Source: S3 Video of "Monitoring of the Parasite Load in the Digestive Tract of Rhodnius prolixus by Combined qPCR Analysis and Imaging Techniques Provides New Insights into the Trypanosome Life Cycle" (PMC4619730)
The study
The authors follow the parasite Trypanosoma cruzi in the gut of its blood-feeding insect vector, Rhodnius prolixus, measuring parasite DNA by qPCR in each gut segment (anterior midgut, posterior midgut, hindgut) and imaging luciferase- or GFP-expressing parasites.

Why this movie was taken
It is one of three fluorescence movies, one per gut segment; this one is the hindgut, 7 days after infection. Adult females were fed blood containing T. cruzi (Dm28c clone) epimastigotes expressing GFP from an episomal plasmid. For microscopy, the paper describes guts dissected in PBS and mounted unfixed between slide and coverslip; the caption says "in vivo". Green is GFP, which marks the parasites; the insect tissue is not labelled. Single panel with black side bars. No clock or scale bar is visible, and the frame interval is not given; many of the file's frames are repeats.

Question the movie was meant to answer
What do the live parasites in the hindgut look like, how are they distributed, and how does each one move or stay in place?

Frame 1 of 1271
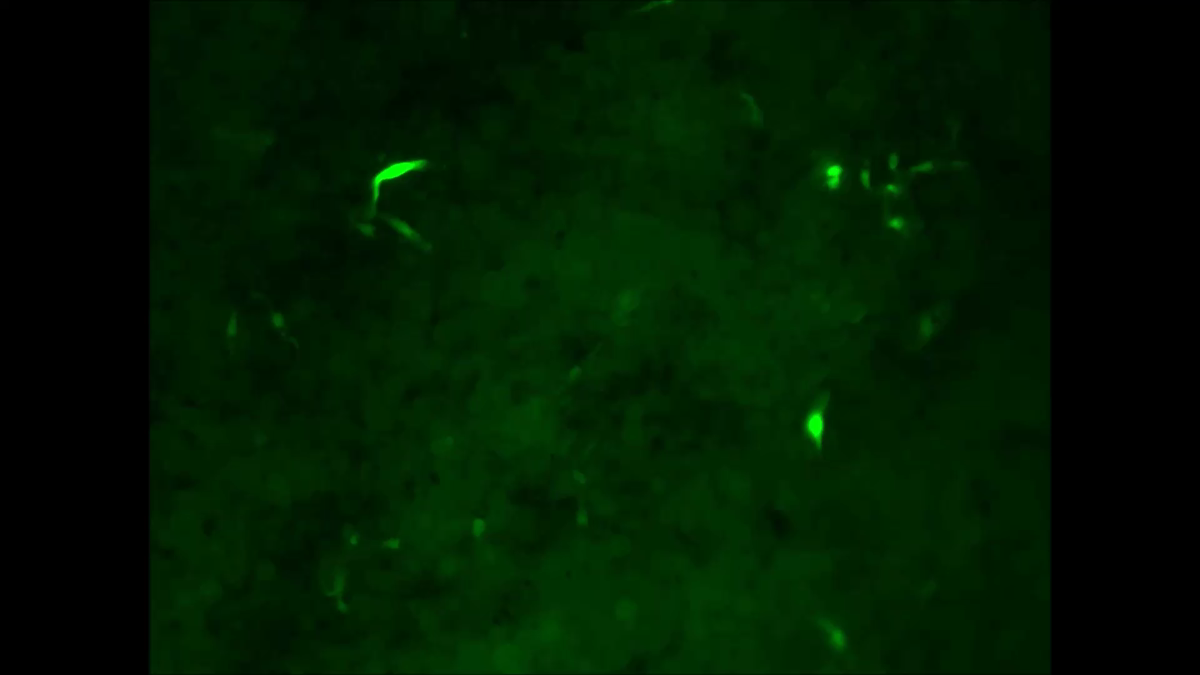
The hindgut of *Rhodnius* is the last stretch of the parasite's journey through the insect. *Trypanosoma cruzi* arrives there as epimastigotes, spindle-shaped cells whose single flagellum emerges near the front and pulls the body along as it beats. In other work, epimastigotes anchor by the flagellum to the waxy cuticle lining the rectum, which helps them resist being flushed out with urine and faeces, and some become infective metacyclic trypomastigotes that leave in the excreta. The movie can test which cells are held and which swim free.

Seven days after the infected meal, GFP-expressing parasites are present here but sparse, mostly as scattered individuals, with one loose group of small cells. One strongly labelled cell is long and sharply bent, as a flexible trypanosome body can be; another is a plump teardrop with a tapering end, and a bright two-lobed object could be a dividing cell, two neighbours or one folded cell. GFP levels differ widely, probably because episomal plasmid copy number varies between cells, although depth also dims some. The diffuse glow is probably gut autofluorescence plus out-of-focus parasites. Shape alone does not securely identify the life stage, and one frame cannot show attachment; that requires seeing whether a cell pivots around a fixed point.

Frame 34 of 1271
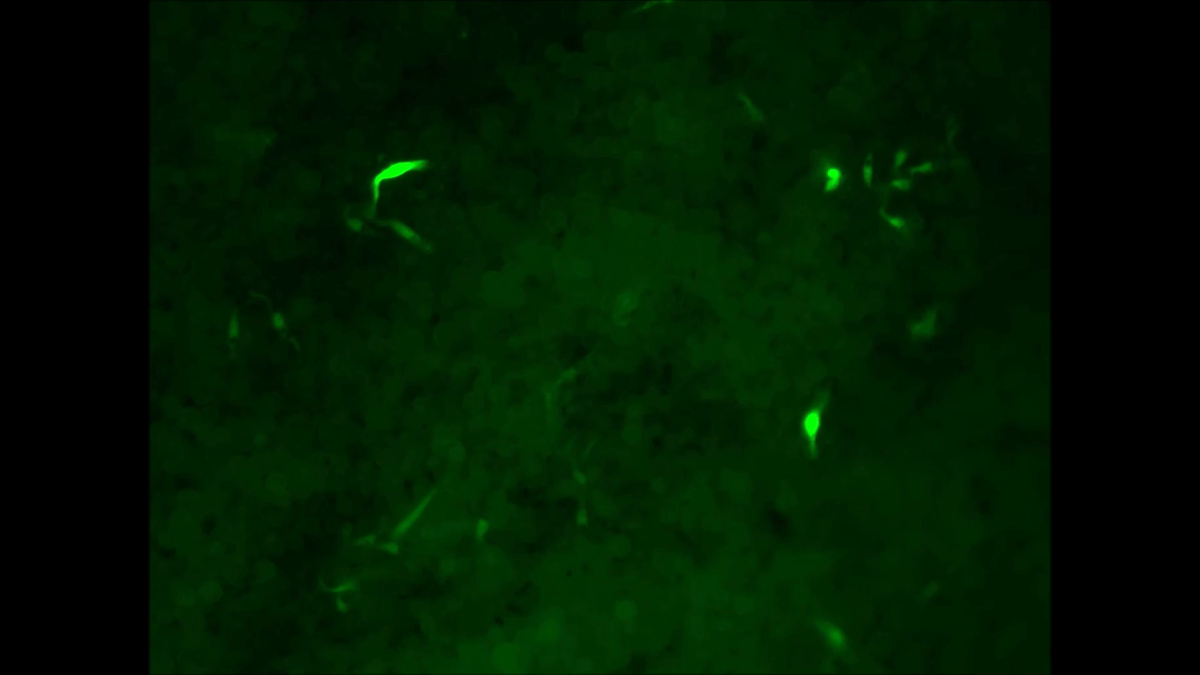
The hindgut population is splitting into one travelling parasite and many that stay put while moving. A long, slender cell, absent at first, comes into focus as a blur, sharpens into a spindle and glides along its own axis for roughly a body length until it reaches a pair of small cells. Steady movement along its axis, while its neighbours hold position, points to flagellar swimming rather than fluid flow. Trypanosomes usually swim flagellum first, but which end carries the flagellum is not resolved here.

Beside its path, one small cell changes from a spot to an elongated profile, and another swings from upright to nearly sideways, with little net travel. Cells in the loose group also reorient, and one hangs from a thin curved extension, possibly its flagellum. This fits tethering, though crowding or confinement under the coverslip could do the same. The brightest bent cell barely changes, so it may be held or inactive. The two-lobed object becomes comma-like as its lower lobe shifts sideways under the upper one, which two overlapping neighbours, a dividing cell or one bending cell could each produce.

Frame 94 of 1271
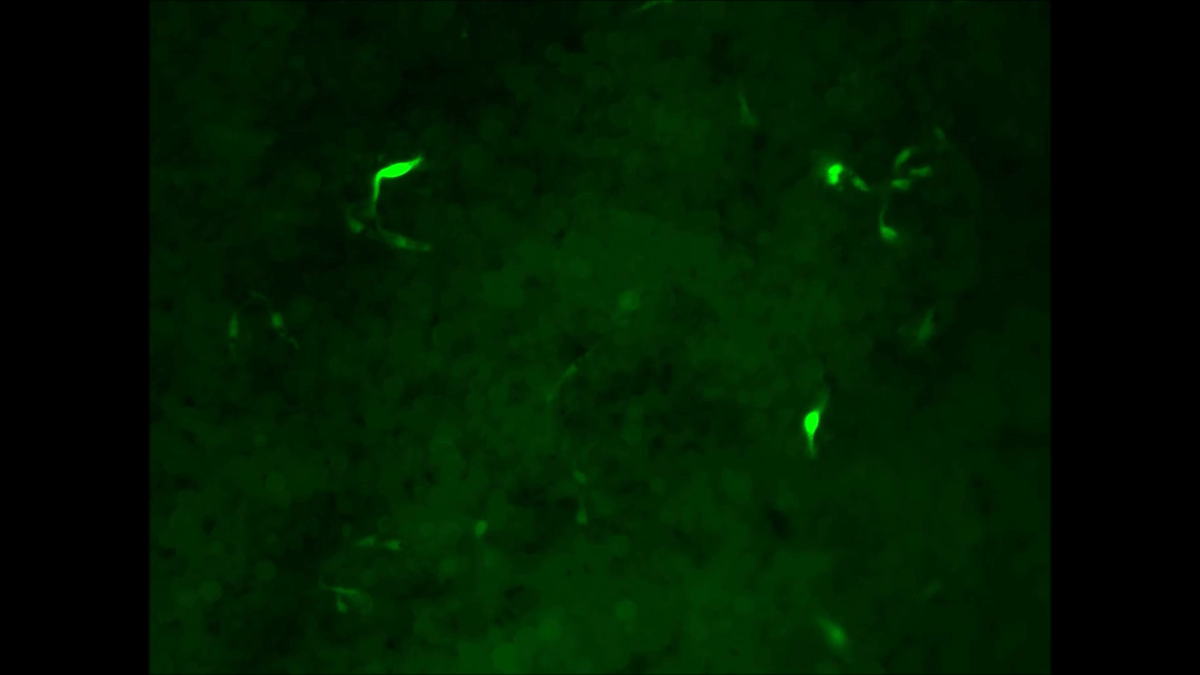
The clearest sign yet of anchoring comes from the loose group. One parasite's body swings out and down while the far end of its thin extension stays near the group's centre, so the cell pivots like a ball on a string. The extension is probably the flagellum, with its beat or bending moving the body; what holds its tip, whether cuticle, debris or neighbouring cells, is not visible. Next to it, a slender cell tilts from upright to oblique, and several bodies now point roughly toward a shared centre, resembling the rosettes epimastigotes form elsewhere.

Below the bright bent cell, another parasite swings steeply and then back toward horizontal, with its inner end nearly fixed, which also suggests tethering.

The swimmer does not settle: it slides past the pair, folds into a hook and disappears, probably leaving the focal plane. The bright comma again shows two lobes, so a dividing cell or two neighbours remain possible. The teardrop cell stays almost still.

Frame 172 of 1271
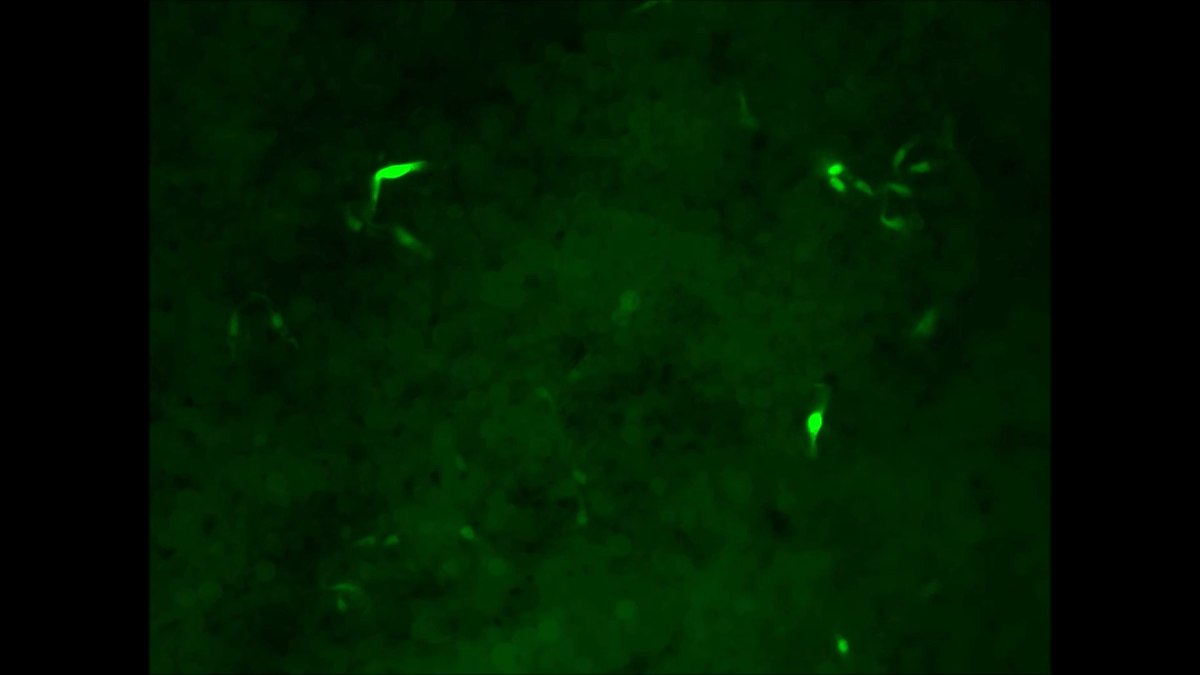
The hindgut parasites keep moving without getting away, which strengthens the case for tethering. In the loose group, the parasite on the long thin extension is drawn up into a blur toward its neighbours, swings back out, then hooks sideways, while the extension's inner end stays near the same spot. Drifting cells would not be expected to return like this; a flagellum bending against an anchor would explain it, though the anchor remains unseen. A neighbour tilts one way and then the other, and the parasite below the bright bent cell again steepens and partly recovers around its inner end.

The two-lobed object now separates into two bodies, the lower one swinging beneath a nearly fixed upper one. This favours two neighbours, or daughters late in division, over a single folded cell. The teardrop cell is not wholly inactive: its body holds still, but a thin extension, probably its flagellum, curls at the tip. The slender mid-field cell fades, probably leaving focus.

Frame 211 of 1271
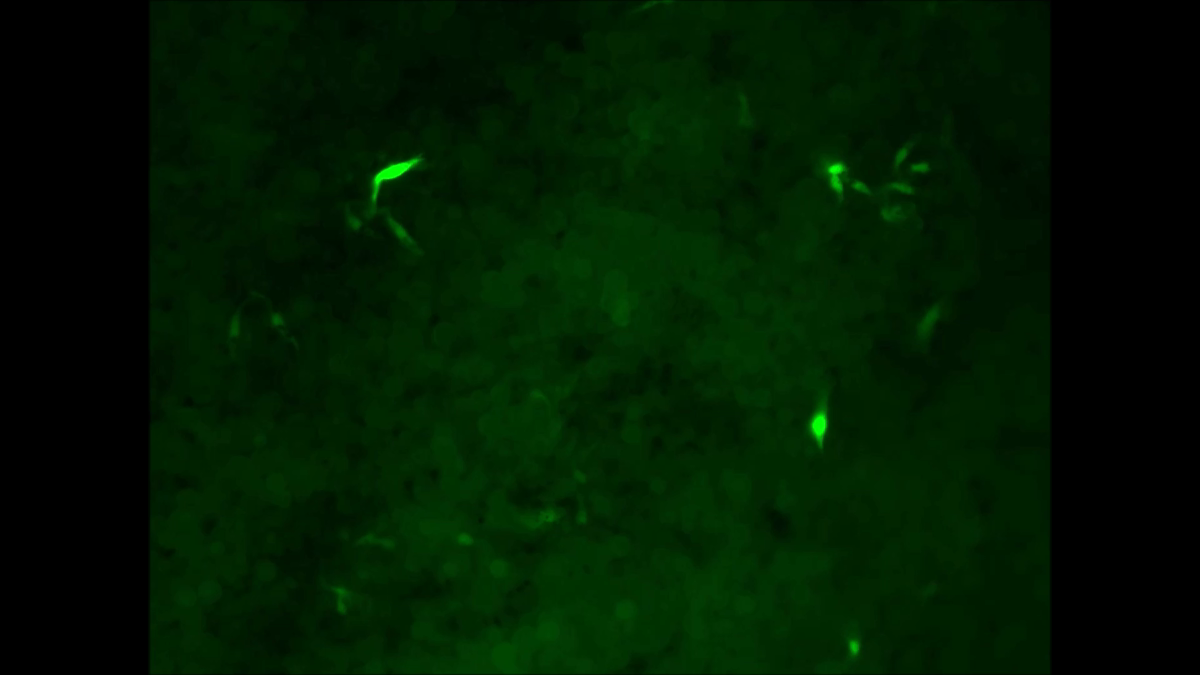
The anchored-looking parasites keep flexing in place, while another cell, or cells, enters the focal plane. Beside the small pair in the lower mid-field, where there was only background, a diffuse patch appears late and slides away from the pair by about a body length. It is probably a parasite swimming in from another depth, but it is too blurred to show whether it is the earlier swimmer.

In the loose group, the parasite on the long extension shortens from a hook to a compact blur near its old position. It has probably tilted out of the plane rather than contracted, since its neighbours stay sharp and nearly still. The parasite below the bright bent cell steepens again around its inner end, and the lower of the two adjacent bodies swings more upright under its partner.

The teardrop cell also rocks slightly, its tapering end changing direction, so its body is less fixed than I said. A small cell near the bottom edge shifts steadily sideways by about its own width; a loose tether or slow drift could explain that.

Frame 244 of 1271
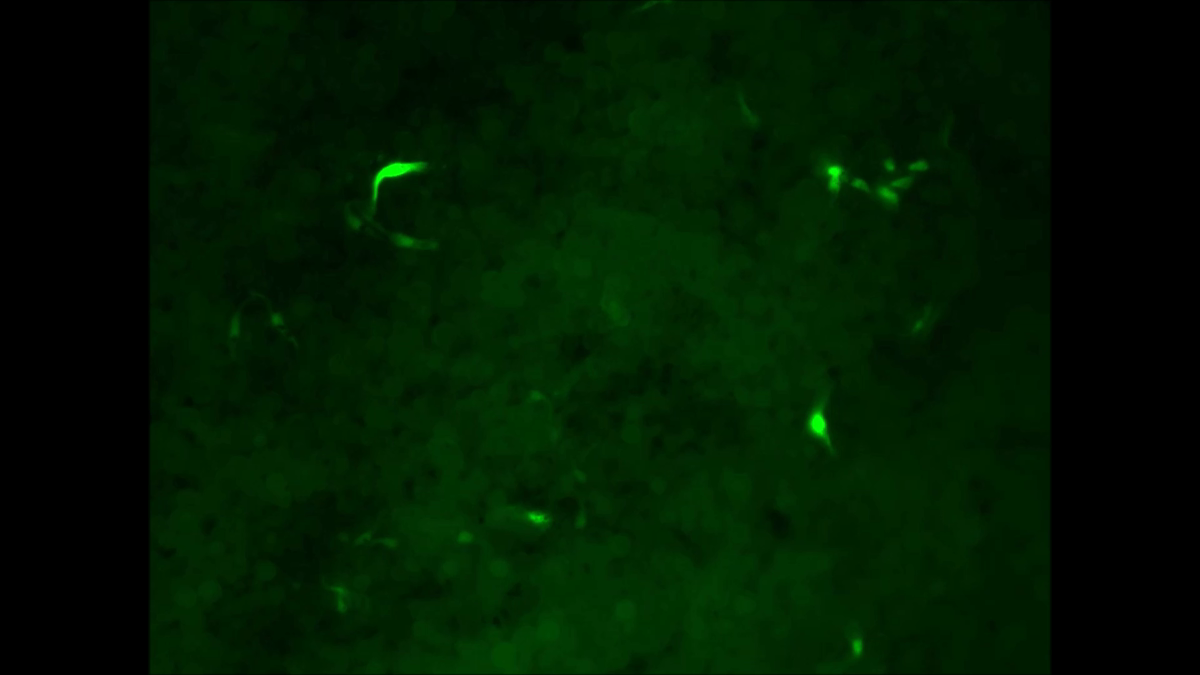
Tethered parasites are sweeping through depth as well as across the plane. In the loose group, the body on the long extension hooks against a neighbour, almost vanishes, reappears farther out, then returns as a sharp, elongated profile. That supports out-of-plane tilting over contraction. A neighbour shortens from a spindle to a spot, probably turning end-on.

The parasite below the bright bent cell swings from steep to nearly horizontal, and a thin process now shows at its inner, nearly fixed end. This is probably the flagellum acting as the tether, though its attachment point is hidden. The bright cell itself rocks its upper arm toward horizontal, but by less than ten degrees, so it is not quite inactive as I suggested; its lower arm moves less.

The blurred patch in the lower mid-field yields a sharp, compact body, confirming a parasite there. It then stays put, so it may be held; a fainter blur beside it could be a second cell. The teardrop's tapering end swings sideways while its body barely shifts.

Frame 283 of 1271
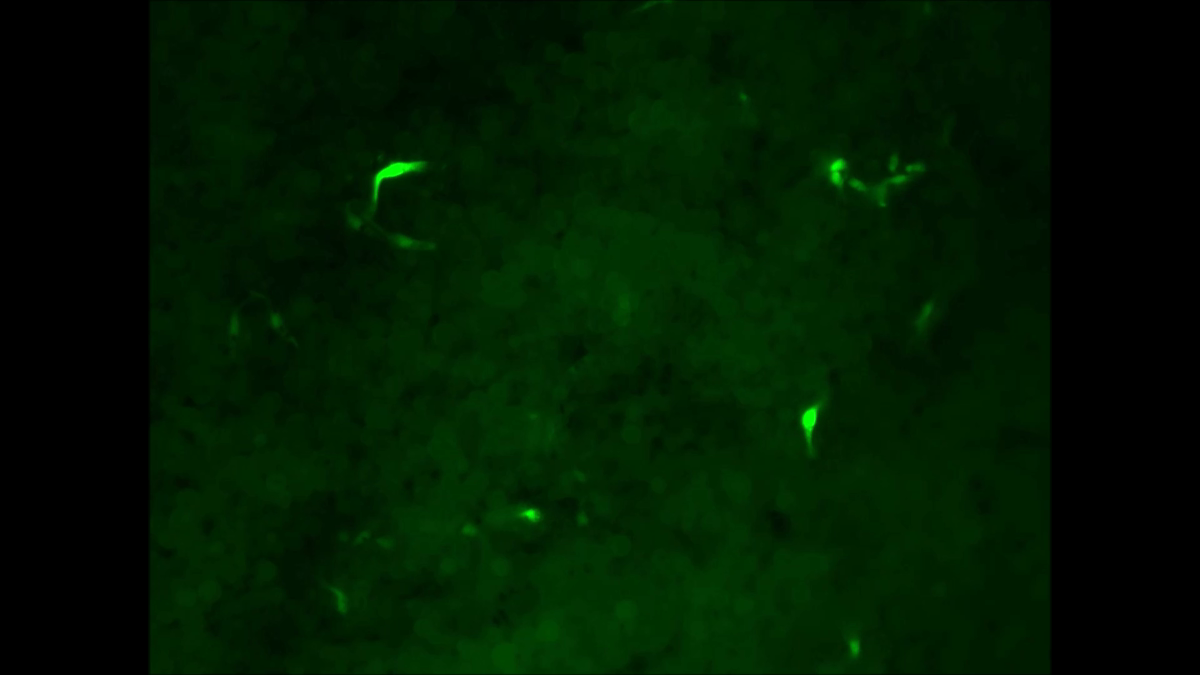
The teardrop parasite now behaves like a tethered cell. It holds almost still for most of the interval, then swings abruptly: its body shifts sideways by a little more than half its own width and its tapering end turns to point straight down, while the faint extension on the opposite side stays close to where it was. That extension is probably the flagellum, with its far end held, so the still spells reflect pauses rather than inactivity. A shove from an unseen cell is possible, but nothing bright passes.

In the loose group, the body on the long extension shrinks to a spot, blurs and dims, then shows as a thin profile pointing downward, again consistent with sweeping through depth. The neighbour that had turned end-on lies out as a spindle again, and the upper of the two adjacent bodies now tilts too, so it is less fixed than I said.

The compact newcomer in the lower mid-field shifts only slightly, favouring retention over swimming. The bright bent cell holds its pose.

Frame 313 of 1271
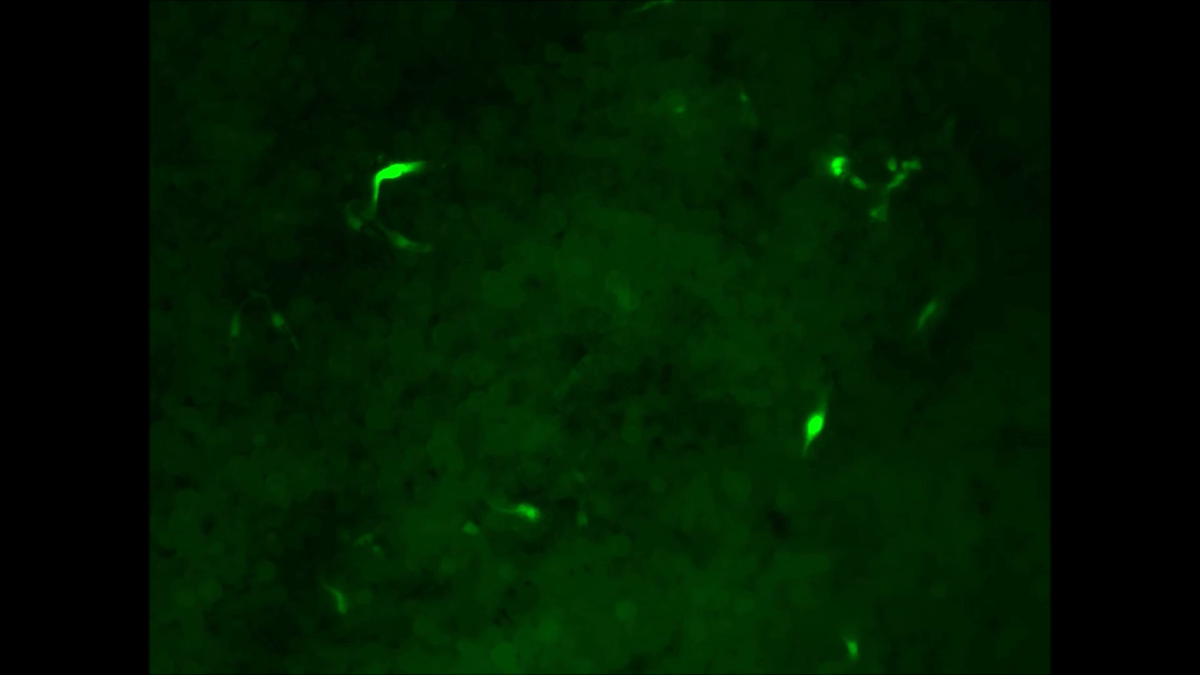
The parasites here keep moving against restraints rather than dispersing, and the teardrop cell shows its restraint more clearly. Its body shifts slightly one way, then swings back and away from its faint extension, until extension, body and tapering end form nearly one straight line. A flagellum held at its far end and pulled straight would look like this, though the anchor itself is still out of sight.

The compact newcomer in the lower mid-field now shows a thin process reaching from its body into the place where I saw a fainter blur. That blur was more likely part of this same cell, perhaps its flagellum, than a second parasite. The body stays nearly in place.

In the loose group, the body on the long extension spreads into a blur, then reappears farther out as a small profile still joined toward the centre, while a neighbouring spindle steepens. The two adjacent bodies draw closer together. Near the top, a diffuse glow travels more than a body length as it gathers into a small spot. This is probably another parasite swimming in through depth, not just one coming into focus where it lay.

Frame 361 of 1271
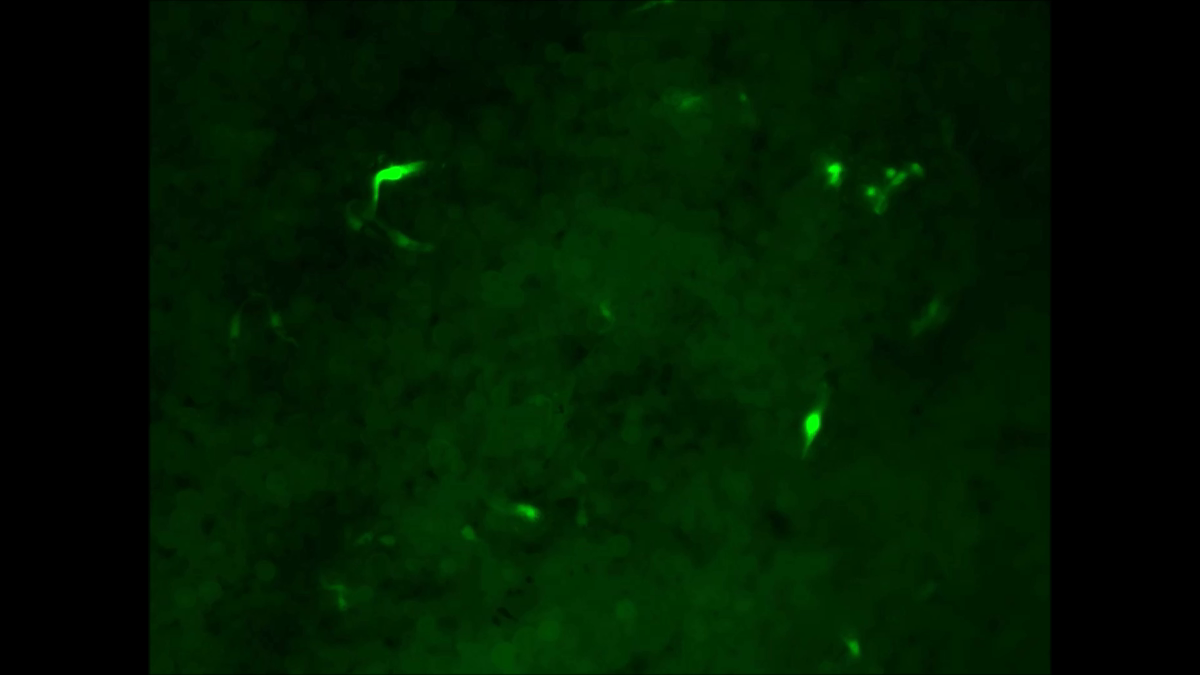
The loose group tightens as one of its tethered parasites is drawn inward. A spindle that had lain between the group and the two adjacent bodies holds its place for the first part of the interval, then slides toward the group and ends as a bright spot beside the body on the long extension. That body first swings down and outward, then folds back up to meet it. The shortening to a spot probably means the spindle turned end-on. A bending flagellum held near the group's centre could reel it in, but active swimming toward neighbours is also possible.

The newly arrived parasite near the top broadens into a blur, then sharpens again close by, so it has stopped travelling and may now be held while it tilts through depth. In mid-field, a diffuse glow present since the start gives way to a small, sharper profile. It lies well away from the slender cell that faded earlier, so it is probably a different parasite.

At lower left, one parasite's thin process bends almost at right angles to its body, probably its flagellum flexing. The teardrop and bright bent cells barely change.

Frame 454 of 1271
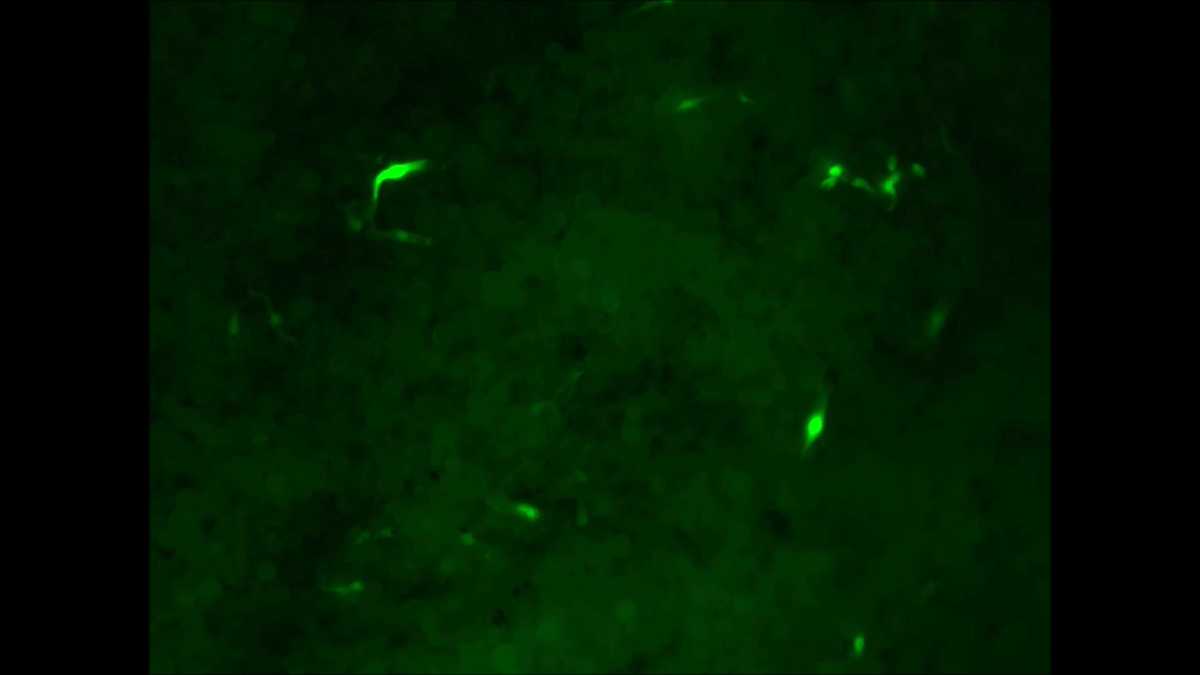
The loose group's parasites appear leashed rather than merely gathering. The spindle that had been drawn in stays as a compact spot at first, then slips back out to lie lengthwise between the group and the two adjacent bodies, with its inner end pointing toward the group's centre. This round trip weakens my idea of active swimming toward neighbours and favours a held flagellum that bends and relaxes. The body on the long extension makes its own cycle, swinging down and away, then folding up against the centre.

The lower of the two adjacent bodies swings from one side of its partner to the other without parting from it, so they are probably still linked or share an anchor. At lower left, the sharply bent parasite straightens until body and process lie nearly in line, and a cell below the group flattens into a blur, then steepens again.

The mid-field profile vanishes early, while the parasite near the top sharpens into a spindle, again suggesting movement through depth.

